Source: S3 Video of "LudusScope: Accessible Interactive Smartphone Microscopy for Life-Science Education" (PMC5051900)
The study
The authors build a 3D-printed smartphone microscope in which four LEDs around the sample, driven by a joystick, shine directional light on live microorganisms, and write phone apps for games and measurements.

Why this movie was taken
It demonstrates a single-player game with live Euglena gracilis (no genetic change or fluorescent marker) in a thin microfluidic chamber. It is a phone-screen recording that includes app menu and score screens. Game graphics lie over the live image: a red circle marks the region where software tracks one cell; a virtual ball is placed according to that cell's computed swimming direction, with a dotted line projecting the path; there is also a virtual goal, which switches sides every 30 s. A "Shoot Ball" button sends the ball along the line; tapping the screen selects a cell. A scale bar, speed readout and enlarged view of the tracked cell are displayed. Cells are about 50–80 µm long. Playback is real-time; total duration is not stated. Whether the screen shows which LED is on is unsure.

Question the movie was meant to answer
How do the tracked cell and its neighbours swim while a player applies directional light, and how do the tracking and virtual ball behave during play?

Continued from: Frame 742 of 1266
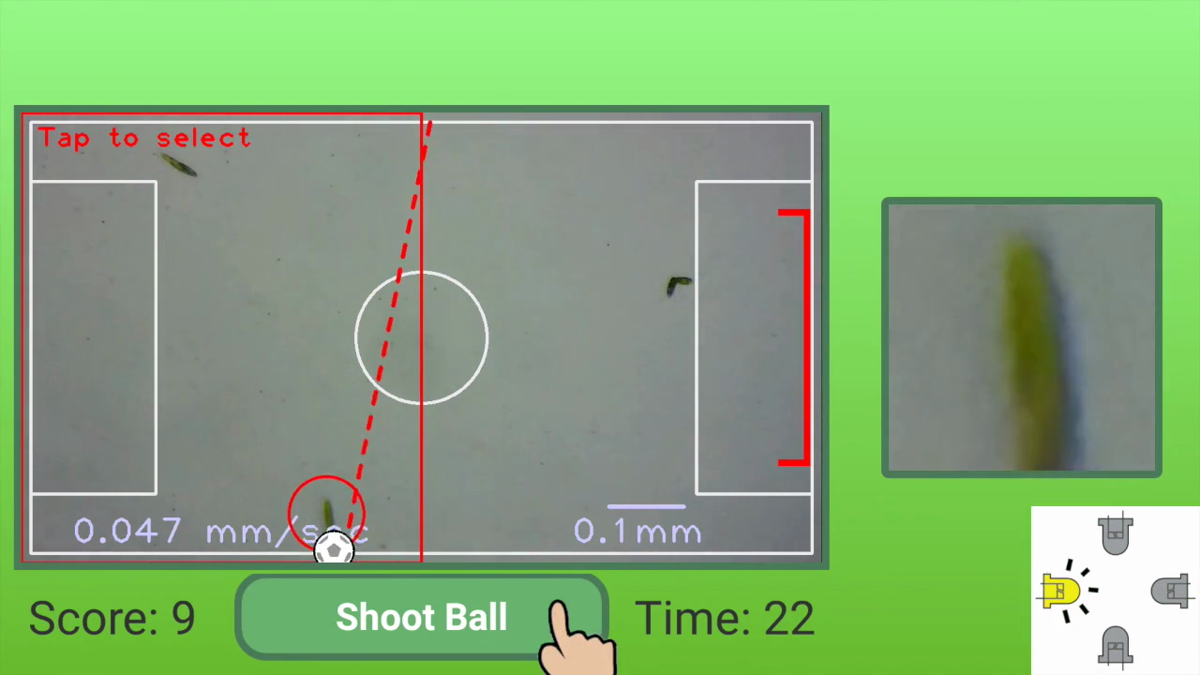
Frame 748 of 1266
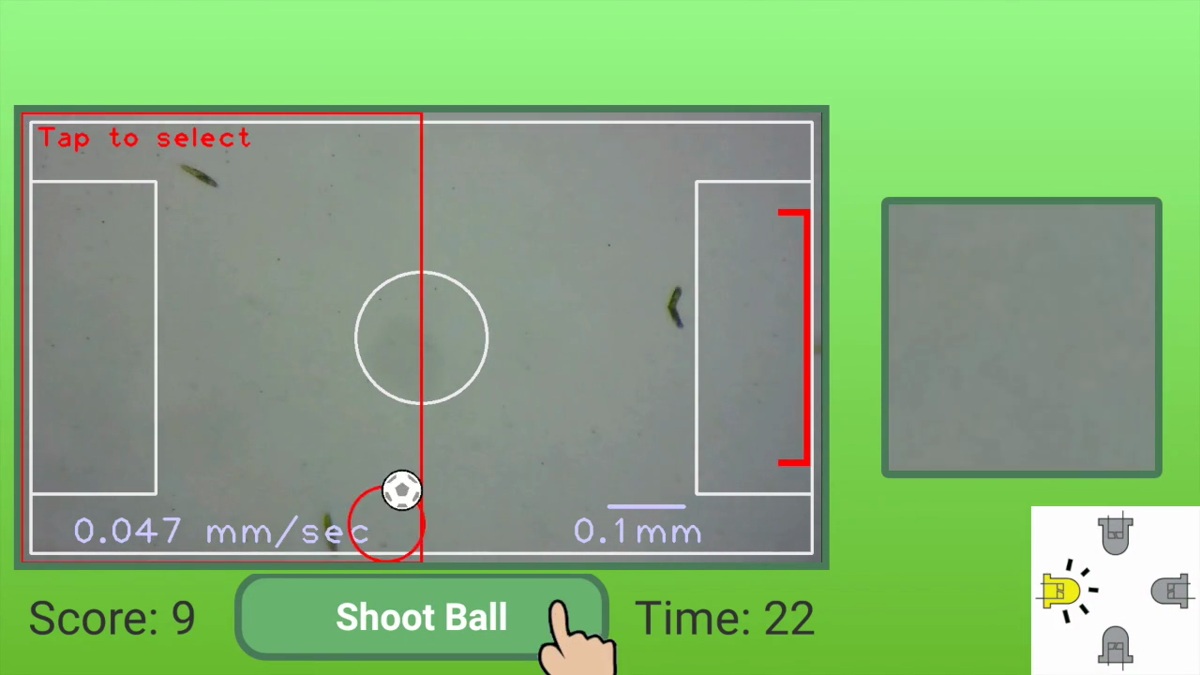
The recently tracked *Euglena* keeps swimming crosswise to the LED whose icon is lit again, moving about 15–20 µm along its long axis toward the chamber's nearer side edge. Because the new heading persists, its earlier pivoting now looks more like a real turn than a helical wobble. Whether light triggered it remains open, since only the icon reported a change. The cell has not turned away from the LED, but so short an interval leaves little time for corrections built up over successive body rolls.

The cell that entered from the LED side advances about 30 µm obliquely goalward, in line with its axis. It was already on that course, so it adds little evidence for phototaxis.

The kinked cell opens from a compact hook into a wide V as its middle shifts crosswise. Pellicle sliding probably unfolds it, although rolling of a bent body could also change its apparent angle.

The circle has left with the shot ball, so 0.047 mm/s is no longer a live measurement.

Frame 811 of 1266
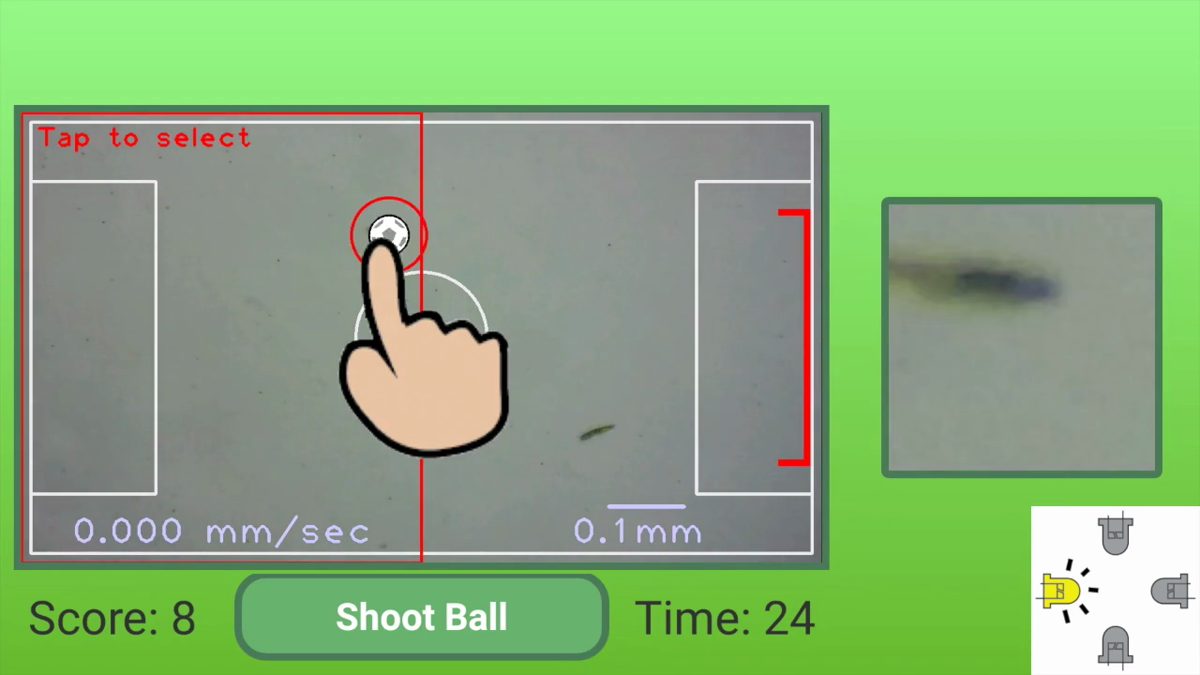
Under the steadily lit LED the *Euglena* split. The cell that came from the LED side cruises about 250 µm obliquely goalward at roughly 0.12 mm/s. Its long axis flattens and then tilts again while its path stays nearly straight, so this looks like helical wobble rather than steering; holding course away from the light is compatible with negative phototaxis but shows no correction.

Another cell enters from the goal side and swims toward the LED at about 0.14 mm/s without turning back over nearly two seconds. It is the second such swimmer, which weakens the case for a uniform response; its sharpening outline suggests it rises or sinks into focus.

The kinked cell leaves past the goal at about 0.13 mm/s while still bending and partly opening, so its flagellum can pull it at normal cruising speed despite pellicle deformation. The crosswise cell leaves by the side edge too soon to test relighting.

The player has just selected the goalward cruiser, so 0.000 mm/s is not its swimming speed.

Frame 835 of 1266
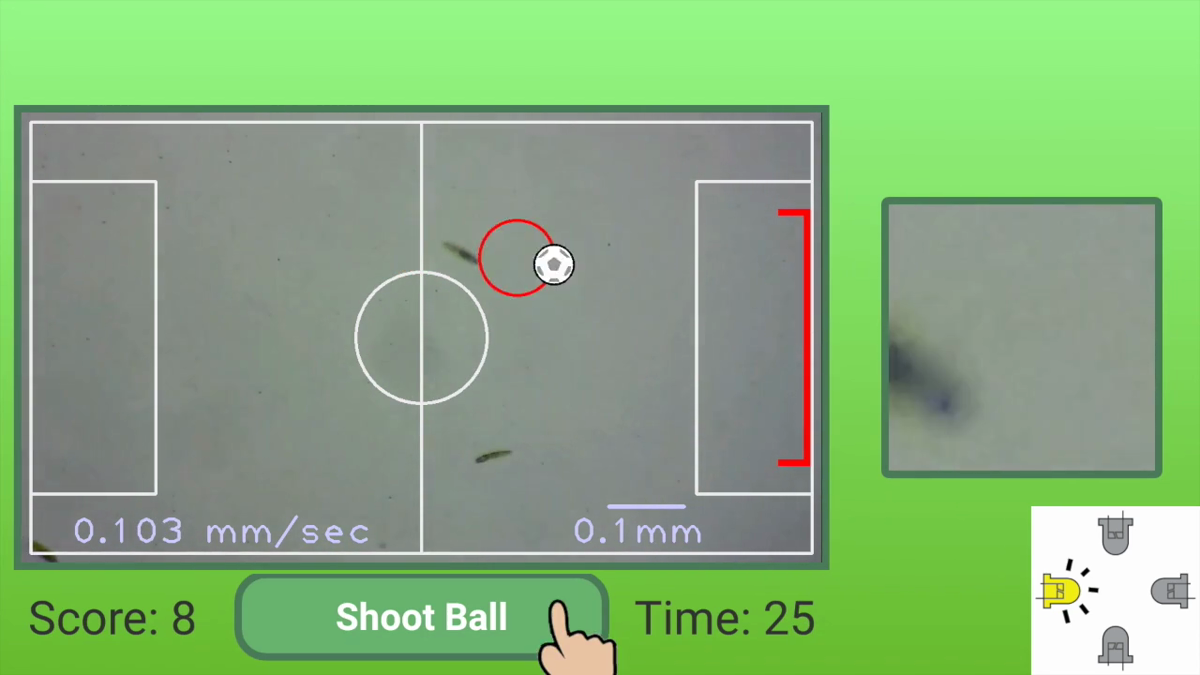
The lit LED still does not impose one course on these *Euglena*. The tracked cell keeps swimming obliquely goalward, away from the light, covering about 100 µm at roughly 0.13 mm/s. Its long axis starts nearly parallel to the light axis and tips to about 25–30°, the same flatten-and-tilt pattern as before, which again suggests the wobble of a rolling, helically swimming body. A small steering bend is also possible, since its path ends slightly steeper.

The opposing swimmer advances about 135 µm toward the LED, at roughly 0.17 mm/s. Its axis flattens slightly, but it shows no turn away. It may be less light-sensitive, adapted, or responding positively at this intensity; the movie cannot separate these. Its sharper outline places it at a different depth from the blurred tracked cell.

A third cell appears at the corner on the LED side, too recently to judge its heading. The readout's climb to 0.103 mm/s probably reflects tracking catching up, not flagellar acceleration; the circle has since left with the shot ball.

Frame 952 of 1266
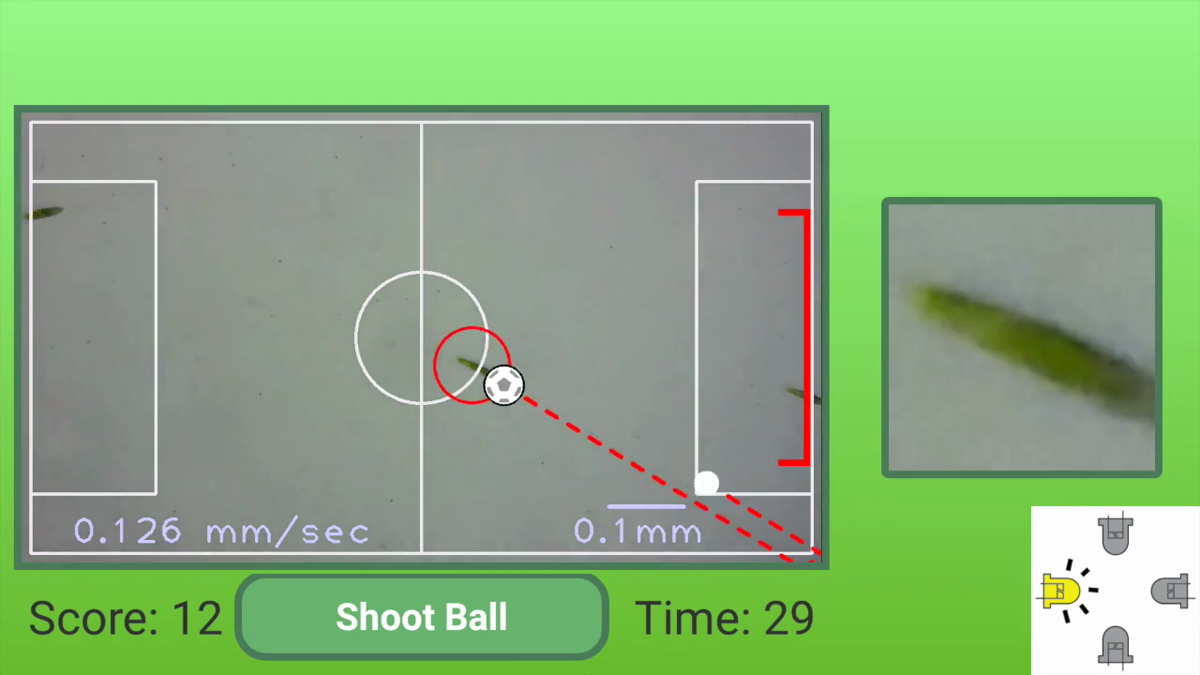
A newly arrived *Euglena* now gives one of the better signs of negative phototaxis. It enters from the side edge on the LED half, steeply crosswise to the light, then bends goalward over about three seconds. Its path shifts from roughly 55° off the light axis to about 30° and its body axis follows, at a fairly steady 0.12–0.14 mm/s. A gradual, persistent bend fits small steering corrections added over successive rolls, though a spontaneous curve remains possible in one cell. This straight, chloroplast-filled cell is then tracked, and the projected ball line matches its real course, unlike the kinked cell's.

The earlier goalward cruiser reaches the goal at about 0.12 mm/s, its axis flattening and tilting again, which supports helical wobble. The opposing swimmer instead continues toward the LED and leaves by the lower edge without reversing.

Near the LED, the corner cell swims along that edge and disappears, while another pivots from steep to nearly along the light axis with little travel; its heading is unsettled.

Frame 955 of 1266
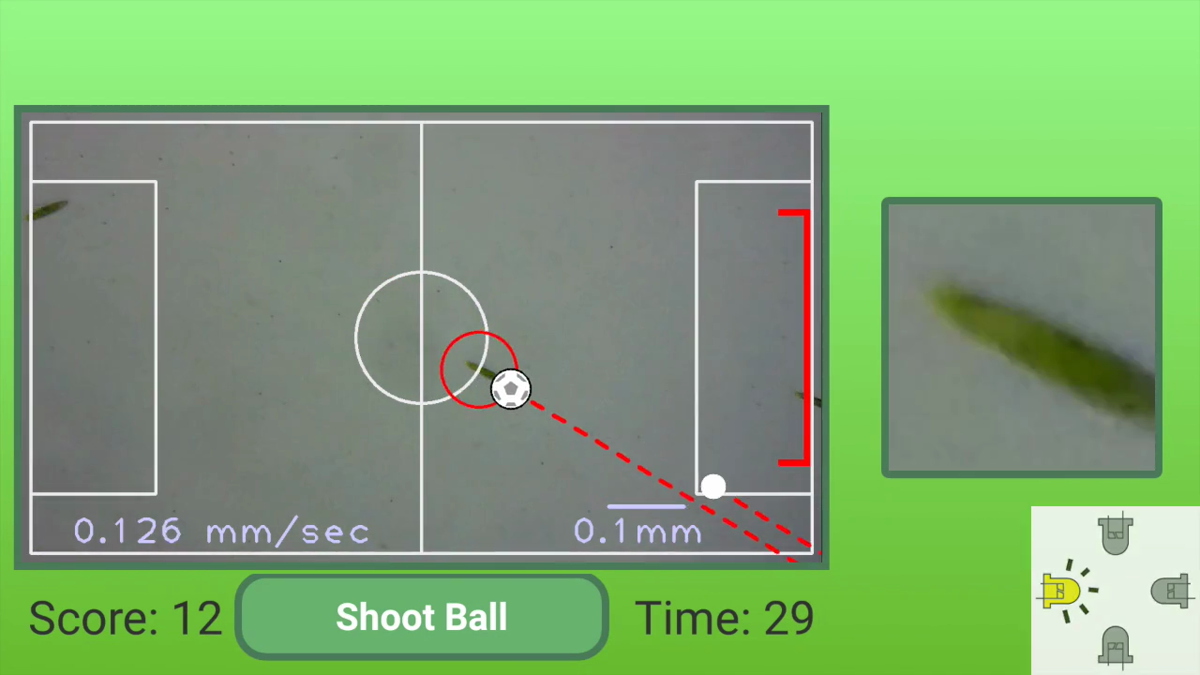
The tracked *Euglena* keeps swimming obliquely goalward, away from the lit LED, advancing about 12–15 µm along its long axis. The persisting heading is compatible with negative phototaxis, but a quarter of a body length is too little to show a new steering correction. Its body stays straight in the enlarged view, so propulsion probably comes from the flagellum without visible pellicle bending.

The cell near the LED, whose heading was unsettled, creeps about 5–8 µm goalward as its axis tilts by roughly 10°. That small, rapid tilt could be helical wobble or the start of a turn. A third cell continues out past the goal.

The live field darkens by about 13% in a tenth of a second, the same size of step that preceded the cells' early bout of pivoting. A real change of light is therefore likely, though a camera adjustment cannot be excluded; no cell has yet had time to stop or reorient. The LED diagram is also starting to fade, so it may soon stop being evidence of light direction.

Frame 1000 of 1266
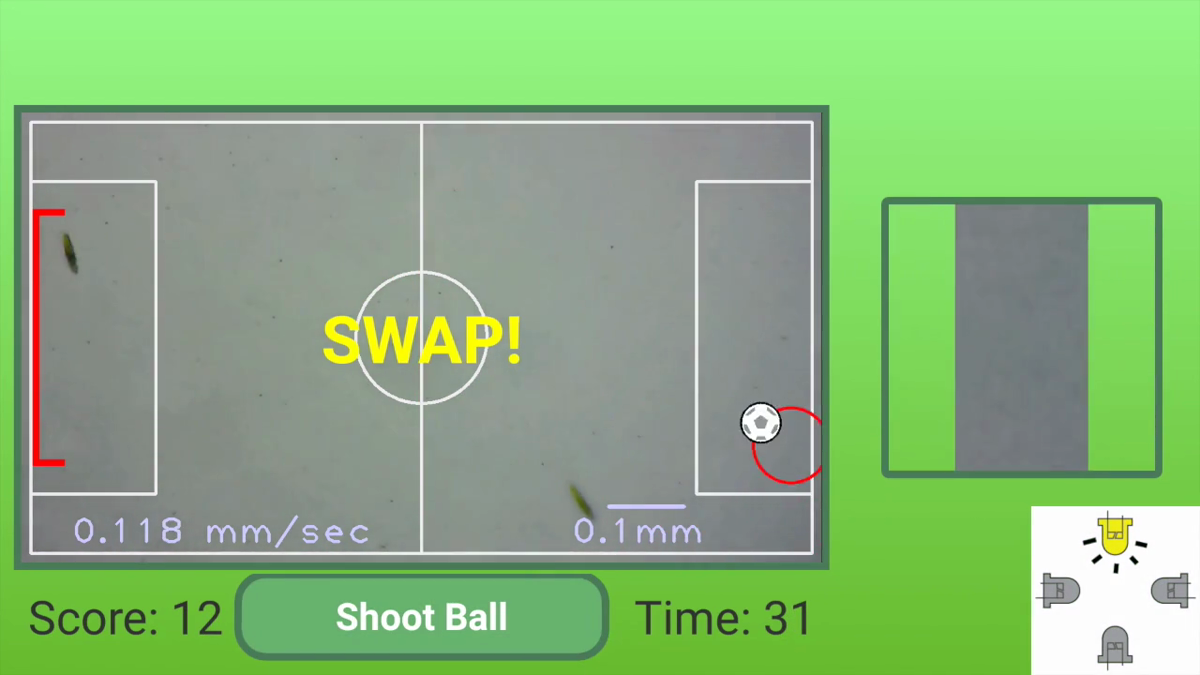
Both *Euglena* still in view are now swimming away from the newly lit LED, roughly at right angles to the previous light direction, as negative phototaxis predicts. The tracked cell covers about 200 µm at roughly 0.14 mm/s as its path steepens from about 30° to 55–60° off the former light axis. Its body axis leads, tipping steeply within about a third of a second, easing back slightly, then staying steep. The fast swing probably includes helical wobble, while the lasting change in path better fits accumulated steering.

The cell beside the former LED swings steep, flattens and shortens at the edge, then re-emerges and swims about 50 µm away from the new LED.

The darkening reverses within a tenth of a second, and both cells begin to tip within about 0.2 s of it, well before the fading LED diagram shows the new direction. The light probably switched at that flicker, with the diagram lagging, although spontaneous wobble cannot be excluded in two cells. The goal meanwhile swaps to the former LED's side. The circle has left with the shot ball, so 0.118 mm/s is stale.

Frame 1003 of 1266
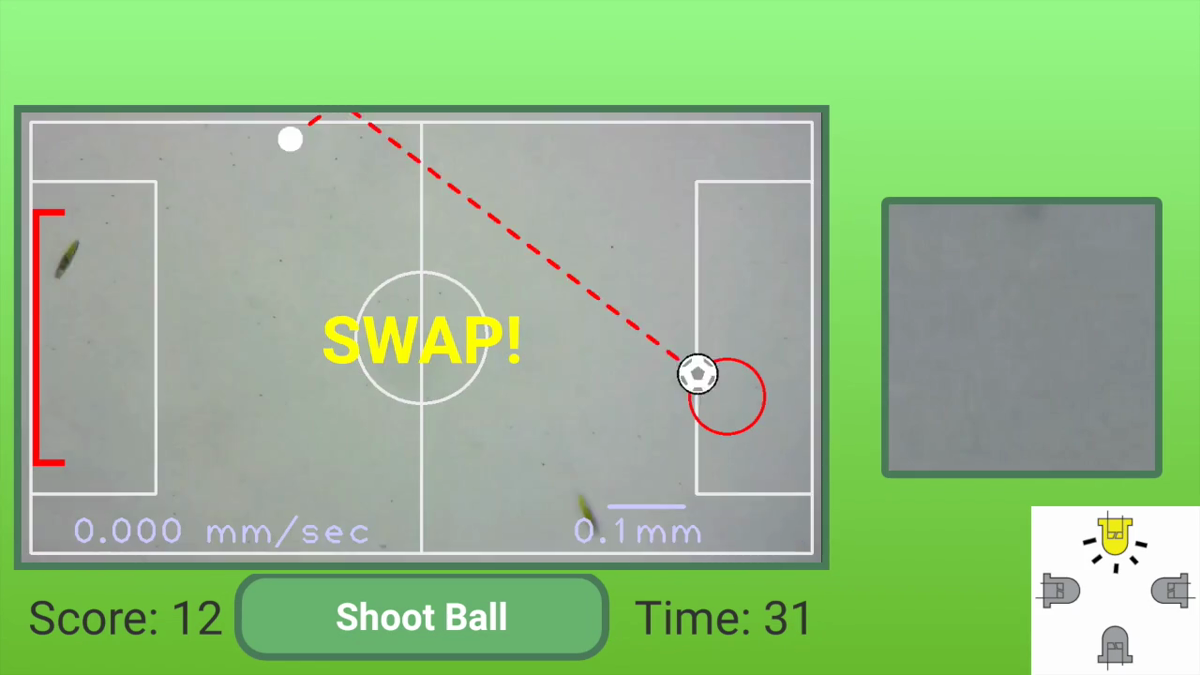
Both *Euglena* keep moving away from the newly lit LED, but the interval is too brief to show new steering. The formerly tracked cell advances about 15 µm obliquely away, with its axis nearly unchanged. This persistence mildly supports its earlier bend being a lasting turn, and so remains compatible with negative phototaxis.

The main change is in the light reaching the camera: the whole field brightens by about 17% within a tenth of a second while the LED icon stays lit. A step this large suggests that the LED illumination changed, perhaps by switching off, although a camera adjustment is possible.

The cell beside the former LED shifts only about 10 µm in the same general direction, yet its long axis swings roughly 45° and now tips to the opposite side of the light axis. Such a swing could be the wobble of a rolling body or the start of a sharp turn; it coincides with the brightening and is faster than gradual light-guided correction. Its body stays straight and spindle-shaped, giving no sign of pellicle bending.

The tracking circle and ball jump to an empty region, so neither the projected line nor 0.000 mm/s describes a living cell.

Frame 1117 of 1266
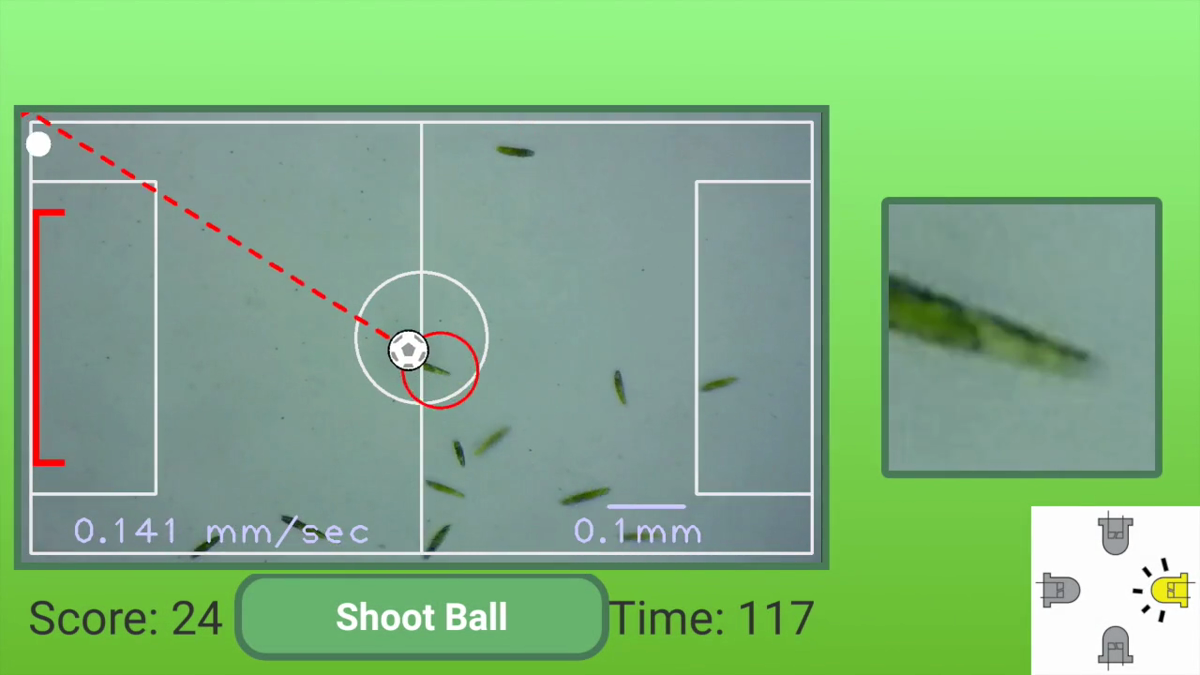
The *Euglena* beside the goal stops making headway after the field's sudden brightening: for about a second and a half it pivots and shortens almost in place, while the brightness eases back and then jumps again by about 12% as the LED icons turn grey. That could be a photophobic response to changing light, or wobble and pitching through depth in one cell. The formerly tracked cell leaves by the edge opposite the earlier LED, and a newcomer descends away from that LED's side.

The timer then jumps from 32 to 116 s, so these are probably different cells, and their crowding near one edge cannot be read as a response. Some now swim away from the LED shown lit, but again without uniformity. The newly tracked cell covers about 200 µm goalward, roughly 30° off the light axis, while its body flattens. Its path barely bends, suggesting helical wobble. Another cell enters from the LED side and also swims away. However, one ascends nearly crosswise, and another swims toward the LED at about 0.06 mm/s, perhaps through different sensitivity or adaptation. The unseen light history prevents separating these causes.

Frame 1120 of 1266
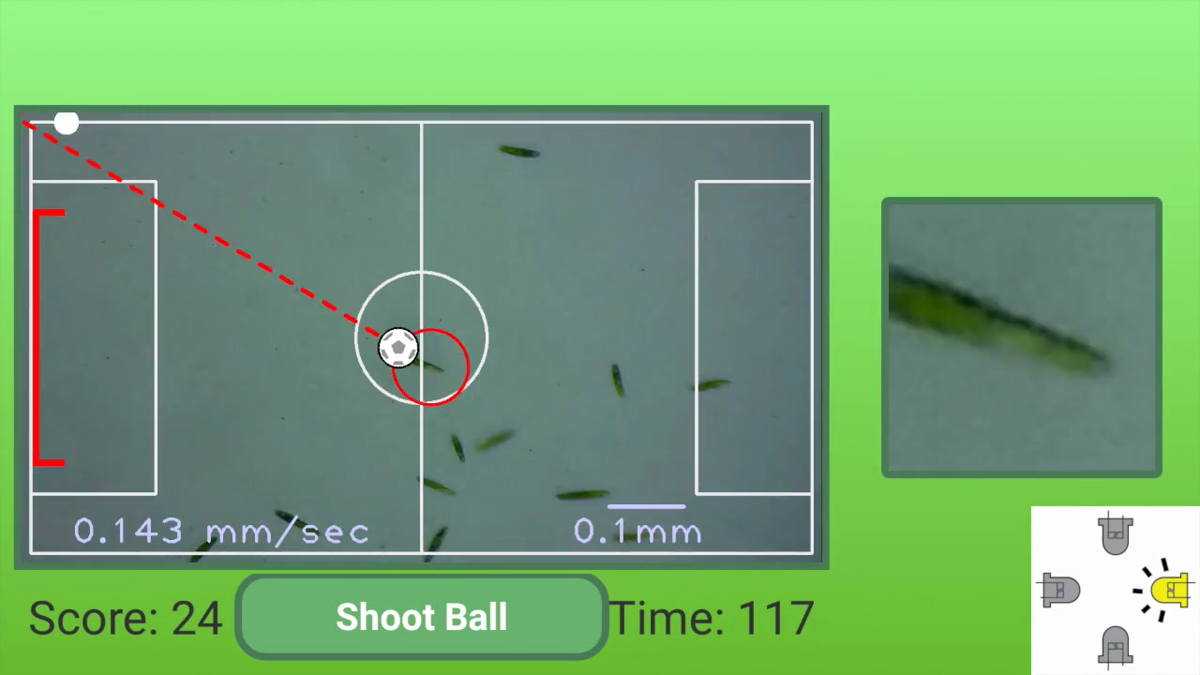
The *Euglena* keep their separate courses under the lit LED, and the interval, only a fraction of a body length of travel, is too short to reveal phototactic steering. The tracked cell swims about 13 µm goalward and away from the light, consistent with the 0.143 mm/s readout. Its straight body lies roughly 20° off the light axis. The enlarged view shows its trailing end, pale and tapered, which probably holds fewer chloroplasts than the green mid-body.

Neighbours confirm the mixed response. Several creep about 5–10 µm away from the LED, but two ascend nearly crosswise and two edge toward it. Two of the cells heading away flatten their axes by about 10° with little travel, which better fits helical wobble than a light-guided turn.

The live field drops by about 20% in a tenth of a second while the LED icon stays lit. This is larger than the earlier darkening that preceded widespread pivoting, so the light on the cells has probably changed without the icon showing it. No cell stops or swings sharply yet, but a photophobic response could hardly have appeared.

